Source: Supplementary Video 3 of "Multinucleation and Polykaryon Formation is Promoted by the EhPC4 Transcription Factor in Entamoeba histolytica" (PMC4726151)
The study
The authors overexpress EhPC4, or the nuclear movement protein EhNUDC, in trophozoites of the parasitic amoeba E. histolytica (strain HM1:IMSS) and examine growth, DNA content, number of nuclei and cell division.

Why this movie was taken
It is the live-cell view of trophozoites transfected with pKT-3M-EhNUDC, which makes Myc-tagged EhNUDC; the human relative of this protein is involved in cytokinesis, nuclear migration and mitosis. Control cells carrying the empty pKT-3M vector are in a separate video. Cells were synchronized by serum starvation, then kept for 24 h at 37 °C in medium with serum. Single panel, greyscale transmitted light (looks like phase contrast; not stated for this movie), no fluorescent marker shown, so nuclei are not labelled. Axiovert 200M, 40× objective, images captured every 2 s; many frames of the file are repeats. No clock or scale bar is visible in the first and last frames. The opening caption gives the cell line and says cells are undergoing cytokinesis.

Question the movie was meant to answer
How does cell division proceed, and how does it end, in trophozoites overexpressing EhNUDC?

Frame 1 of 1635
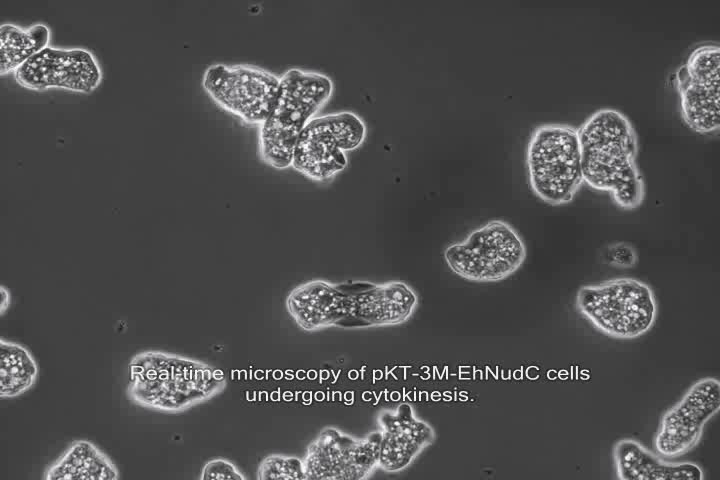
These are trophozoites of *Entamoeba histolytica*, single amoebae that crawl by actin-driven protrusion. Each holds a granular endoplasm crowded with vesicles and vacuoles inside a clear, actin-rich cortex. In this species, mitosis proceeds within an intact nuclear envelope, and nuclear division is only loosely coupled to cytokinesis. Earlier work describes daughters crawling apart and stretching the bridge between them. That bridge may break, sometimes with help from a neighbouring amoeba, or the daughters may fuse back into a multinucleate cell. The experiment asks whether extra EhNUDC, whose human relative acts in mitosis and cytokinesis, changes how division proceeds and ends.

After serum re-feeding, the population looks active and well attached, with irregular outlines and clear, organelle-poor protrusions on several cells. The best candidate for division is the elongated cell near the centre: its granular cytoplasm forms two lobes joined by a narrower waist, flanked by clear zones that are probably thin cortical cytoplasm. It could be early cytokinesis, but a crawling amoeba can take a similar shape, and the unlabelled nuclei cannot settle it. The bent cell beside it has only a shallow notch, and the touching cells elsewhere may be neighbours or daughters. No separation can be judged yet.

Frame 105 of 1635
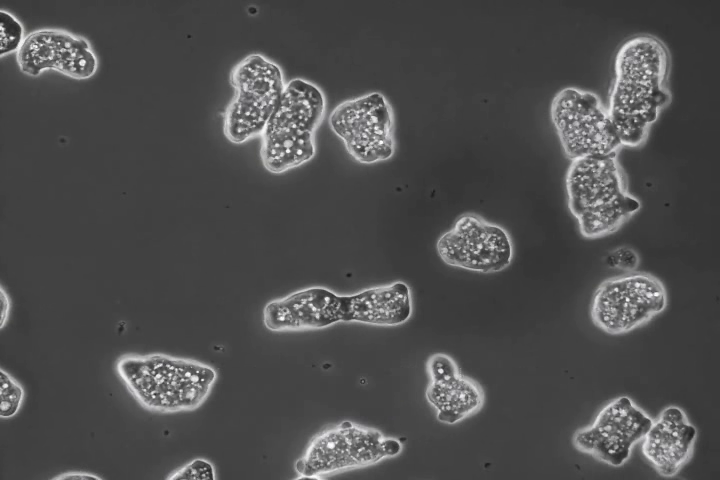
The central cell now looks like a genuine division. Its waist has tightened into a true constriction while the two granular lobes moved apart, lengthening the cell. The clear zones that flanked the waist persisted through the first half of the interval, then withdrew, so the furrow now forms the cell's outer edge. They were probably thin cortical sheets spread on the substrate. The waist is darker and has few vesicles, as if endoplasm has been squeezed into the lobes.

Clear protrusions appeared at the outer ends late on, which fits daughters pulling in opposite directions. Actomyosin contraction at the furrow may contribute, but the movie cannot separate the two forces. The lobes remain joined.

Elsewhere, contacts form and break through crawling: one amoeba leaves the group of three without a visible bridge, and another crawls into the neighbouring pair, making a chain. Touching alone is therefore poor evidence of division here.

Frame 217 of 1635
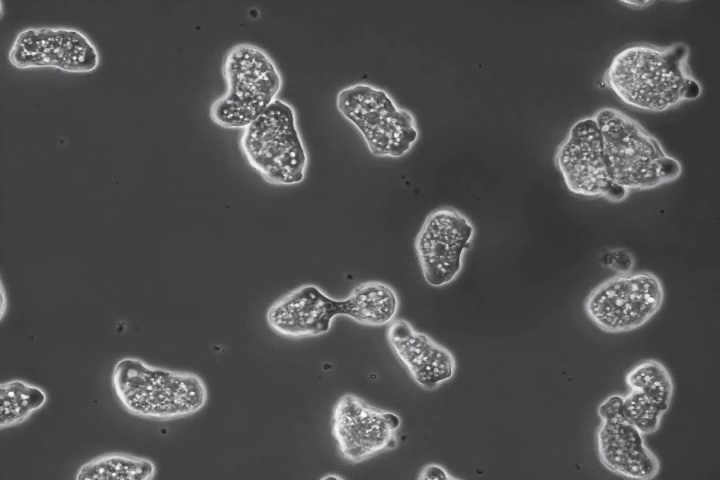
The dividing trophozoite is turning its furrow into a narrow intercellular bridge, and the daughters do not move farther apart to make it. The waist thins into a dark, nearly vesicle-free stalk while the whole pair gradually shortens. The clear protrusions at the outer ends have withdrawn, and the smaller daughter has rounded up. This weakens my earlier emphasis on outward pulling: local cortical contraction, probably by actomyosin, plus endoplasm draining into the lobes, explains the thinning better, although some tension from traction could remain. The larger daughter tapers into the bridge with clear cytoplasm at its base. The bridge is still intact.

A neighbouring amoeba has crawled up to the smaller daughter, leading with a rounded, clear protrusion. It meets the daughter's side rather than the bridge, so this is not yet evidence of assisted severing.

The chain of three packed together, then one amoeba crawled free without a visible bridge; the remaining two press closely but keep a sharp boundary, with no sign of fusion.

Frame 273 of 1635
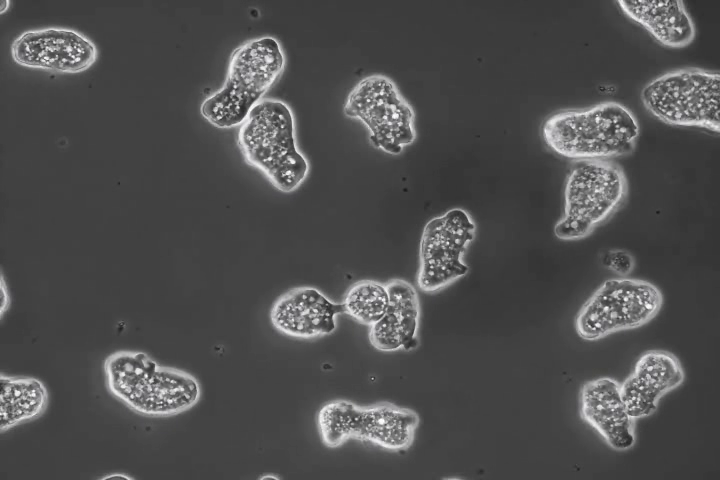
The daughters are still joined, but the bridge keeps shrinking: it is now a short, thin, almost vesicle-free thread. The pair shortens slightly as this happens, and both daughters become rounder without moving apart, so local cortical contraction and drainage of cytoplasm into the cell bodies remain a better explanation than traction. A small skirt of clear cytoplasm persists where the larger daughter meets the thread. Final severing has yet to happen.

The visiting amoeba has pressed against the smaller daughter and swung round to its far side, away from the bridge. Their boundary stays distinct, which argues against fusion. It could nudge or anchor that daughter, but it is not cutting the bridge.

The tightly packed pair shows that close contact is reversible: the boundary blurs briefly, then the two amoebae peel apart with no bridge, probably by crawling and changing shape. Below the dividing pair, an amoeba has lengthened and gained a broad waist; this could be early furrowing or just locomotion.

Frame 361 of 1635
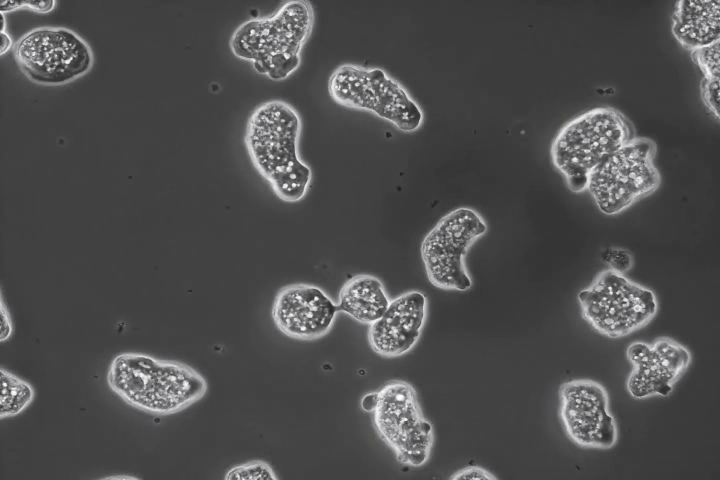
The division has reached a slow stage: the furrow has done its work, but the last thread is not severed. Both daughters stay rounded and nearly stationary, drawing only slightly closer, while the bridge remains short, thin and almost vesicle-free. The clear skirt on the larger daughter has shrunk to a small cone, as if cortical cytoplasm is still being drawn into the cell body. Neither daughter puts out a sustained outward protrusion, so little traction seems available to break the link. Final severing is probably a separate step from contraction, but whether EhNUDC delays it cannot be judged without the control.

The visiting amoeba has become a compact oval and now touches the smaller daughter over a narrower patch, without displacing it or reaching the bridge.

The amoeba below lost its broad waist, bulged irregularly and became one compact body with small blebs, so the possible furrow was most likely locomotion. Other contacts remain reversible: two pairs separate by crawling, while the upper-right amoebae press together again, their boundary still traceable.

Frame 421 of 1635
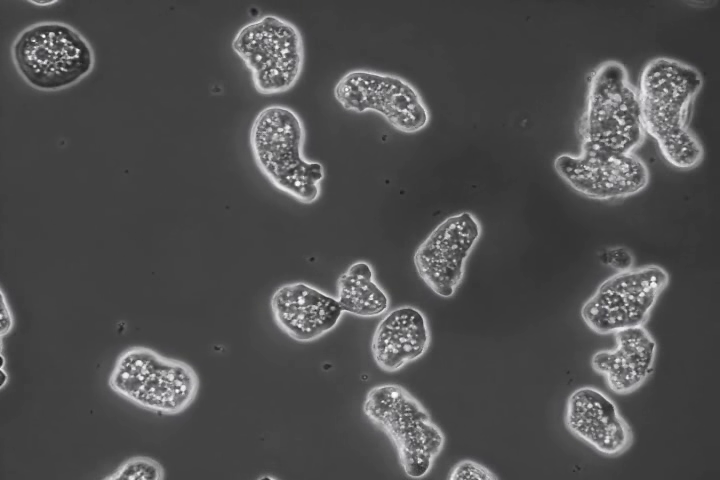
The division is still at its last link, but the daughters are becoming active again. The smaller daughter, rounded until now, pushes out a blunt lobe about midway through the interval. The lobe begins clear and then fills with granules, as expected if the cortex yields first and pressurized endoplasm flows in. It points sideways to the bridge, so it pulls little along the bridge axis. The larger daughter tapers towards the link with clear cytoplasm at its tip, and the thread is now so short that the cell bodies almost touch. The neck has not widened and no vesicles cross it, so there is no sign of re-fusion, though a cut this small could be missed.

The visiting amoeba detaches and leaves a clean gap, so its contact neither cut the bridge nor merged the cells.

At upper right, a third amoeba crawls in beside the packed pair, whose boundary becomes hard to trace late on. Overlap is likelier than fusion, given their earlier reversible contacts, but this needs watching.

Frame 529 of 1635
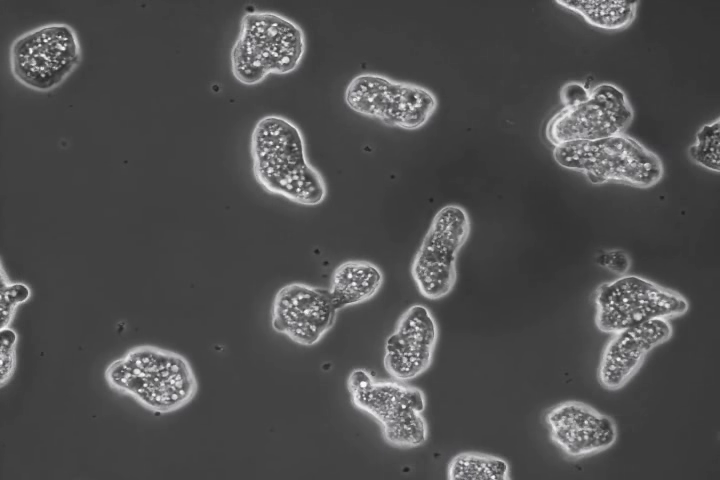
The division has changed direction: the link between the daughters is widening again instead of breaking. Early in the interval its dark neck thickens and a few vesicles appear in it. It then becomes a broad, granular stalk, mostly continuous with the smaller daughter, which has withdrawn its side lobe and become oval. Endoplasm is probably flowing back into the bridge as furrow contraction relaxes or internal pressure overcomes it. This weakens my earlier view that only severing remained, and suggests the daughters could re-fuse. However, a dark zone persists where the stalk meets the larger daughter, so a protrusion from the smaller daughter lying against its sister could look similar. Free vesicle exchange is not shown, and without the control the reversal cannot be assigned to EhNUDC.

The former visitor stays detached, so it did not trigger the widening by contact. At upper right, the third amoeba crawls away and the packed pair's boundary becomes distinct again, supporting overlap over fusion.

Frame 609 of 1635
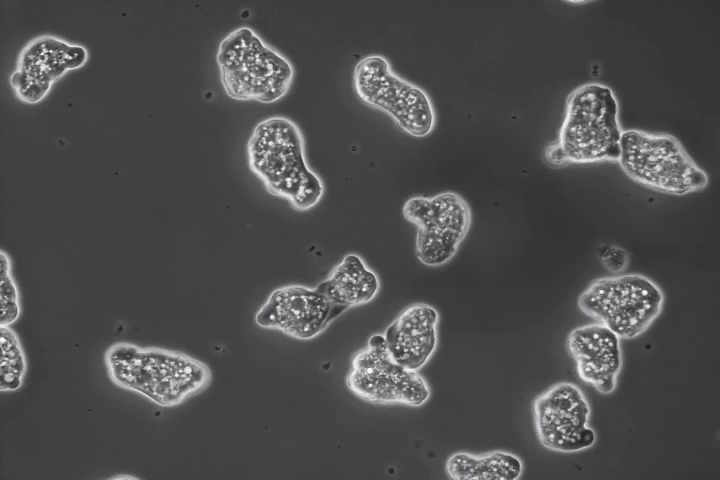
The division is backing up further: the daughters are rebuilding a wide connection. The stalk first stays broad and dark, then clear, vesicle-poor sheets spread along both sides of it, and by the end the two granular lobes nearly meet between them. This resembles the arrangement before furrowing, so the furrow has probably regressed, with relaxed cortex spreading again on the substrate. A continuous web on both flanks makes my alternative of one daughter merely lying against its sister less likely, although overlapping protrusions from both are possible and vesicle crossing is still not shown.

Late on, both daughters lengthen and push small clear-tipped protrusions from their outer ends, away from each other. Renewed crawling may be stretching the webs, perhaps towards a second attempt at separation, but the waist has not narrowed yet.

The amoeba below crawls against the former visitor without fusing, and neither touches the dividing pair, so the reversal needs no neighbour's contact. At upper right, the packed pair pulls apart to a narrow contact, confirming separate cells.

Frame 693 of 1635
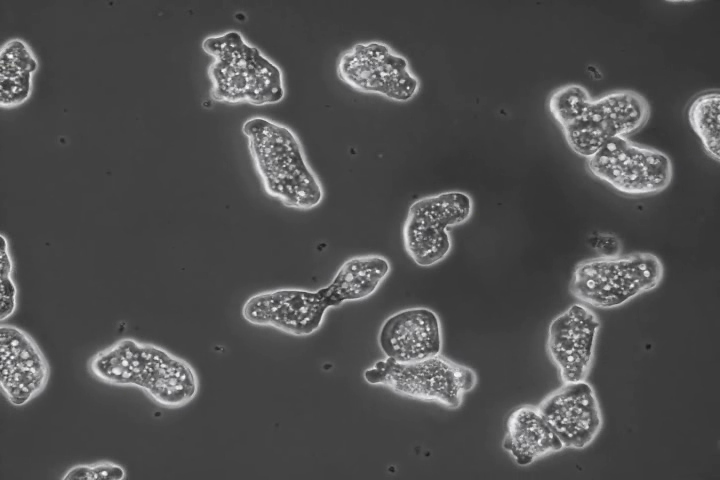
The dividing trophozoite has begun a second attempt at separation: the re-widened connection constricts again while both daughters stretch away from each other. The clear webs persist at first, then draw in over the middle of the interval, leaving a dark neck that changes little afterwards. Unlike the first constriction, which mostly tightened as the pair shortened, this one comes with lengthening of the whole pair, and each daughter is drawn out along the division axis. Traction from crawling probably adds to cortical contraction now, though the movie cannot separate the two. The neck is still thicker than the earlier thread and holds a few vesicles, so the daughters remain joined. Furrowing here is evidently reversible and repeatable, but without the control this cannot be assigned to EhNUDC.

No neighbour touches the neck. At upper right, one amoeba briefly looks constricted, then becomes a two-lobed, forked cell, so this was probably pseudopod extension rather than division. At lower right, amoebae exchange partners by crawling, without visible fusion.

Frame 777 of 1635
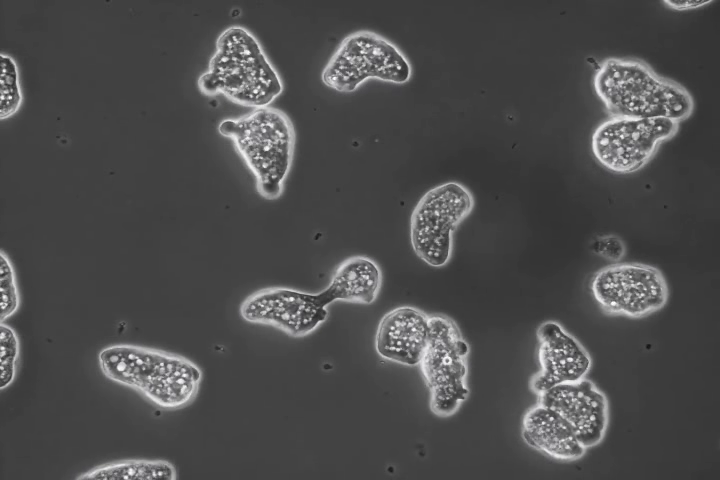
The dividing trophozoite has progressed in its second attempt: the neck is drawn into a narrower, longer, almost vesicle-free bridge. Most of the change comes gradually as the smaller daughter withdraws its stretched outer end and rounds up, while the larger stays elongated with its far end nearly still. The pair shortens slightly, so traction, which I emphasized last time, is not driving this stage by outward movement. Cortical contraction and endoplasm draining into the smaller daughter fit better, as in the first attempt, though an anchored larger daughter could still hold the bridge under tension. The bridge is intact, and no neighbour touches it.

At upper right, the forked amoeba rounds up as one cell, confirming pseudopod extension. It and its partner later push out rounded protrusions. The partner's starts clear, then fills with granules, probably pressure-driven blebbing in which the cortex yields before endoplasm enters. Elsewhere, amoebae meet or slide around each other with boundaries intact.

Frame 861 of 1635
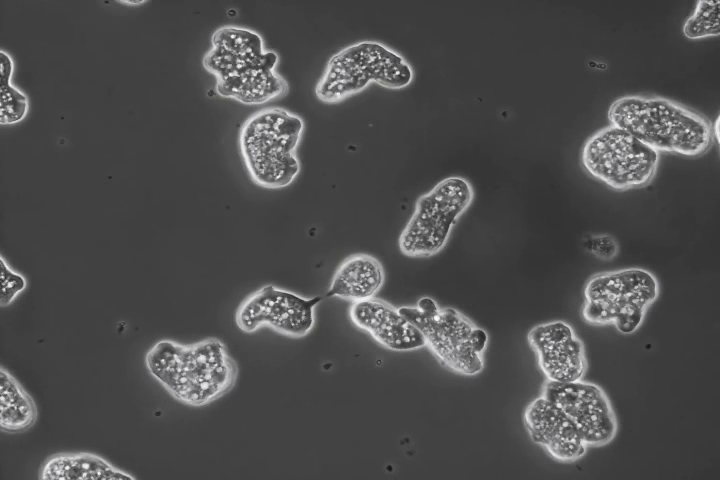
The dividing trophozoite has carried its second attempt to the verge of severing: the neck becomes a thin, nearly vesicle-free thread whose middle, at the end, is almost too faint to see. This time the bridge lengthens as it thins. The smaller daughter first stretches outward, then rounds up, while the larger compacts into a bent body, leaving clear cones at both ends of the thread. The pair's overall length barely changes, so cell bodies withdrawing from the bridge, probably by cortical contraction and endoplasm drainage, explain most of the thinning; anchored daughters could keep it under tension. Whether a hair of continuity remains cannot be seen.

The former visitor extends a clear-edged lobe and reaches the smaller daughter's side only in the last seconds. The slow thinning came first, so the visitor did not cause that, but the thread's middle fades in the same captured image in which contact becomes firm, so a push on the daughter could have helped the last step. It does not touch the thread.

The upper-left pair parts without a visible bridge. At right, a lone amoeba's clear bleb gives way to a granular lobe, supporting pressure-driven protrusion.

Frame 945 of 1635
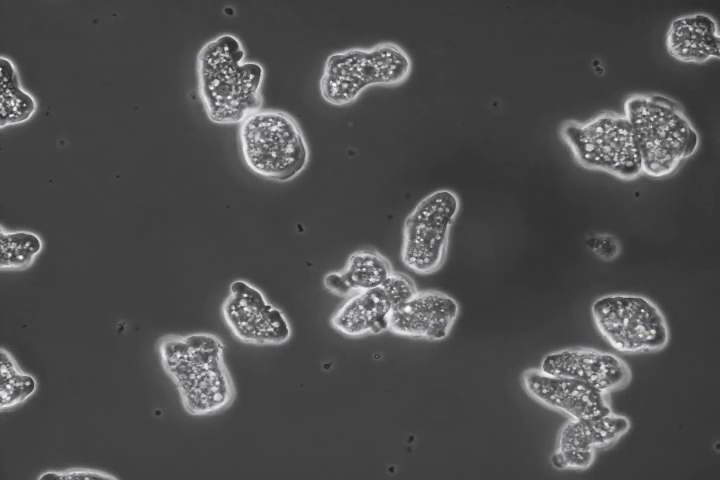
The dividing trophozoite completes cytokinesis: the faded thread is gone in the very next captured image, and the daughters stay apart as separate cells, so the earlier furrow regression only delayed separation. The cones vanish at once, leaving a tiny spike on the larger daughter, and that daughter shifts slightly away. This fits an already thinned link failing under mild tension. The larger daughter then puts out several clear blebs, briefly touches the big amoeba on its far side, and stays on its own; the smaller also becomes lobed.

The former visitor was pressed against the smaller daughter when the thread broke, then pushed a clear lobe against it and settled beneath it, between the sisters. It may have nudged the link, but no cutting is visible. In earlier work, about a third of divisions were helper-assisted, with helpers migrating through the bridge [PMC2659751]; that passage is not seen here, so assistance is possible but unproven.

Late on, the amoeba on the visitor's outer side sends a clear bleb between the cells, which fills with granules and becomes a wedging lobe. At lower right, the packed amoebae slide past one another with boundaries intact, supporting contact without fusion.

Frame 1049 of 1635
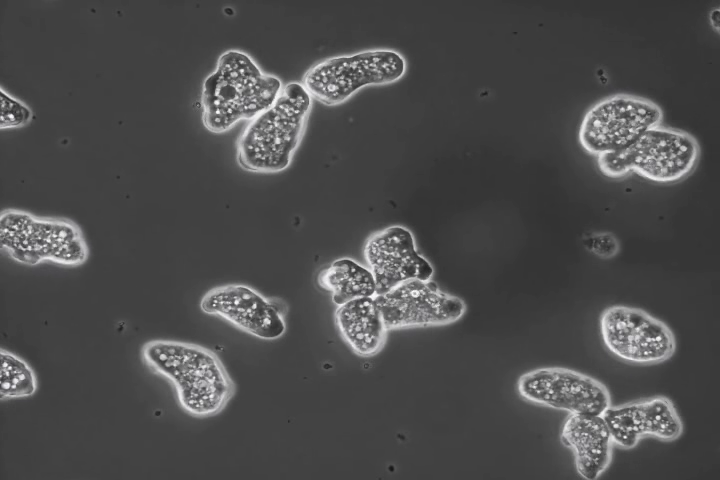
The sisters' separation holds, and they are now well apart. The larger daughter stands alone beside the big amoeba on the far side of the former bridge, rounding up and then stretching. The smaller daughter is one of a tight group of four, with the former visitor below it, the right-hand amoeba, and the elongated amoeba, which crawls in from above during the first half. By the end bright boundaries separate all four bodies, with no bridge reforming and no sign of fusion. The wedging lobe is drawn back as part of the right-hand amoeba.

That amoeba repeatedly pushes out clear blebs from its tapered outer end, the first on a narrow neck, then pulls them in or fills them with granules. It gains little ground, probably because its inner side stays attached while a locally weak cortex yields to internal pressure. The smaller daughter does the same on its free side, with a lobe that fills on a narrow neck.

At lower right, a lone amoeba briefly touches the stack and withdraws, and the stack opens into three cells meeting at one point. At upper left, an amoeba extends a clear-tipped lobe between two neighbours. No second division is evident.

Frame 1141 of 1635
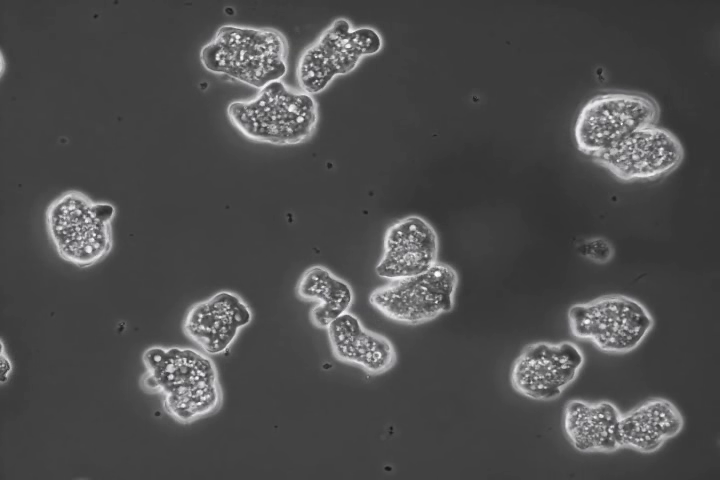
The crowded group breaks up into individual amoebae with no thread drawn out, and the smaller daughter leaves as an independent cell. The former visitor pulls free below it first; the smaller daughter elongates, stays against the right-hand amoeba longer, then withdraws, bends and touches the visitor again at a narrow point. That contact resembles a bridge but joins two unrelated cells that had just been apart. The larger daughter, still on its own, pushes a clear lobe that fills with granules onto the big amoeba beside it, then broadens; the narrow lobe mimics a neck but is only a protrusion.

At lower right, one amoeba crawls off the stack, leaving two that meet at a pinched, dark junction. A still image would suggest furrowing, but they were already separate cells pressed together.

In the upper trio, the middle amoeba pushes between its neighbours and its boundary with the right one blurs, then a clean gap returns. The upper-right pair overlaps similarly before its boundary reappears. Adhesion and overlap, not fusion, explain both. Many cells put out short clear or dark-tipped lobes, with little net travel, probably cortical blebbing.

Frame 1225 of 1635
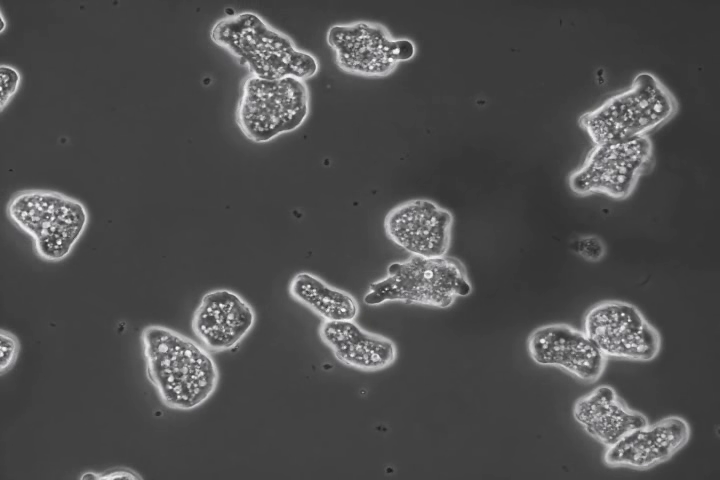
No second division begins in this interval, and the sisters remain apart. The smaller daughter stays separate from the former visitor while touching it: it straightens, and their narrow contact becomes a side-to-side junction with a bright boundary. The larger daughter rounds up beside the big amoeba, their boundary also intact. Adhesion without merging is therefore the usual outcome of contact here, even for cells fresh from division.

At right, two lone amoebae show how contact can mimic cytokinesis. They start apart, touch early, and midway overlap into what looks like one long cell with a waist; their boundary then sharpens again. Below them, the pinched pair pivots open and slides into an oblique contact without drawing out a thread, supporting adhesion rather than furrowing.

Just above the small cells, the lower amoeba of the close pair widens and pushes out organelle-poor lobes from several sides, while its contact with the upper cell narrows. Such competing protrusions probably explain its small net travel. The lone amoeba at left instead elongates, shifts outward and later broadens, showing that some cells still crawl effectively.

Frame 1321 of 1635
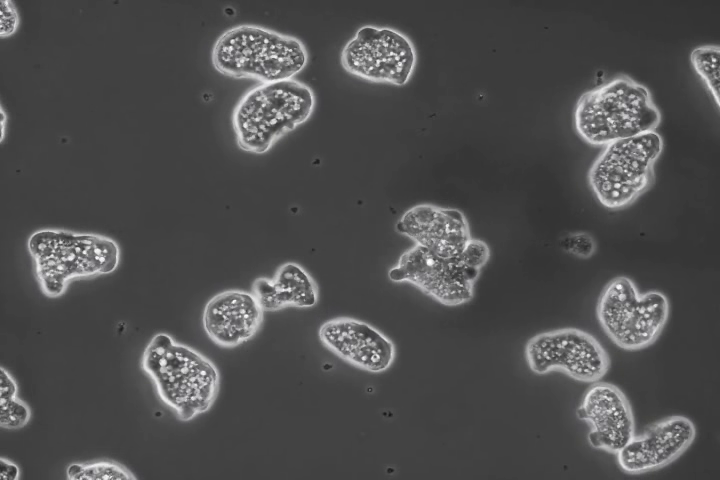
The smaller daughter leaves the former visitor and crawls back to its sister. Its contact with the visitor narrows, then opens around mid-interval without drawing out a thread, and it shortens into a compact cell. By its projected area it is clearly the smallest of the three, about three quarters of the visitor and of the larger daughter. It then extends a clear lobe across the gap, and the lobe touches the round larger daughter at the end. Both cells are complete and separate beforehand, with open medium between them, so division had produced two independent cells that now meet again by crawling.

Just above, the close pair turns its narrow contact into a broad one and pushes lobes out on several sides. By the end its boundary is hard to trace. Overlap is likelier than fusion, given earlier reversals, but it is unresolved.

At right, the touching amoebae separate, and one then develops a deep cleft. A lobe had just bulged from that side, so this is probably uneven protrusion; a furrow would have to deepen.

The lone amoeba at left shows how blebs can become movement: it forms two clear ones, one granule-filled lobe dominates as the body shifts that way, then the cell forks again. The large amoeba below repeatedly blebs at one corner with little travel.

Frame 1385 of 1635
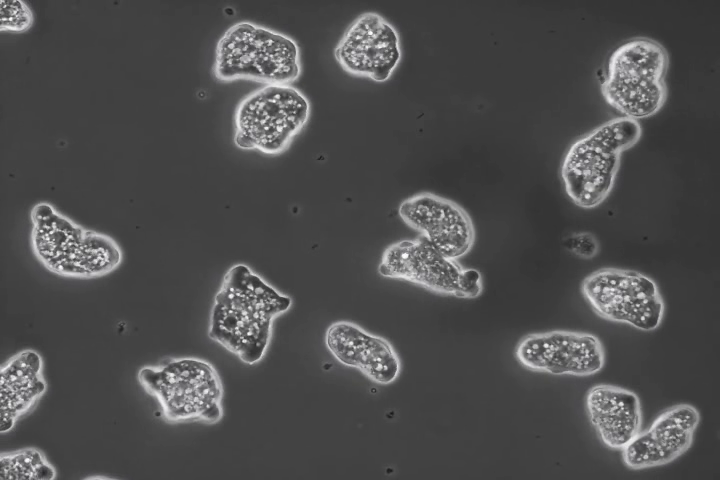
The two sisters appear to fuse back into one cell. Their narrow junction keeps a bright boundary for the first half while the smaller daughter blebs beside it; then, between one captured image and the next, the boundary is gone and granules lie continuously across a broad waist. The waist disappears within a few more images. So sudden a change, after seconds of stable contact, is what the opening and widening of a membrane pore would produce. The merged body covers the area the two partners covered together, to within a few per cent, which overlap would not do, and pushes out several clear corners as one unit. Membrane fusion with cytoplasmic mixing is therefore very likely. The sisters had been fully separate for about 2.7 minutes at one image every 2 s, so this is re-fusion after completed severing, not regression of a furrow. In earlier work about a fifth of divisions ended with the halves fusing, but there before the bridge was cut [PMC2659751]. The former visitor remains separate. EhNUDC's role cannot be judged from this cell alone.

The close pair behaves differently: its boundary returns as the cells slide apart, supporting overlap. The cleft on the right-hand amoeba quickly vanishes, so it was uneven protrusion. At upper right, two amoebae separate; the lower re-establishes contact through a clear bleb that fills with granules, while the upper gains a shallow waist, not yet evidence of division.

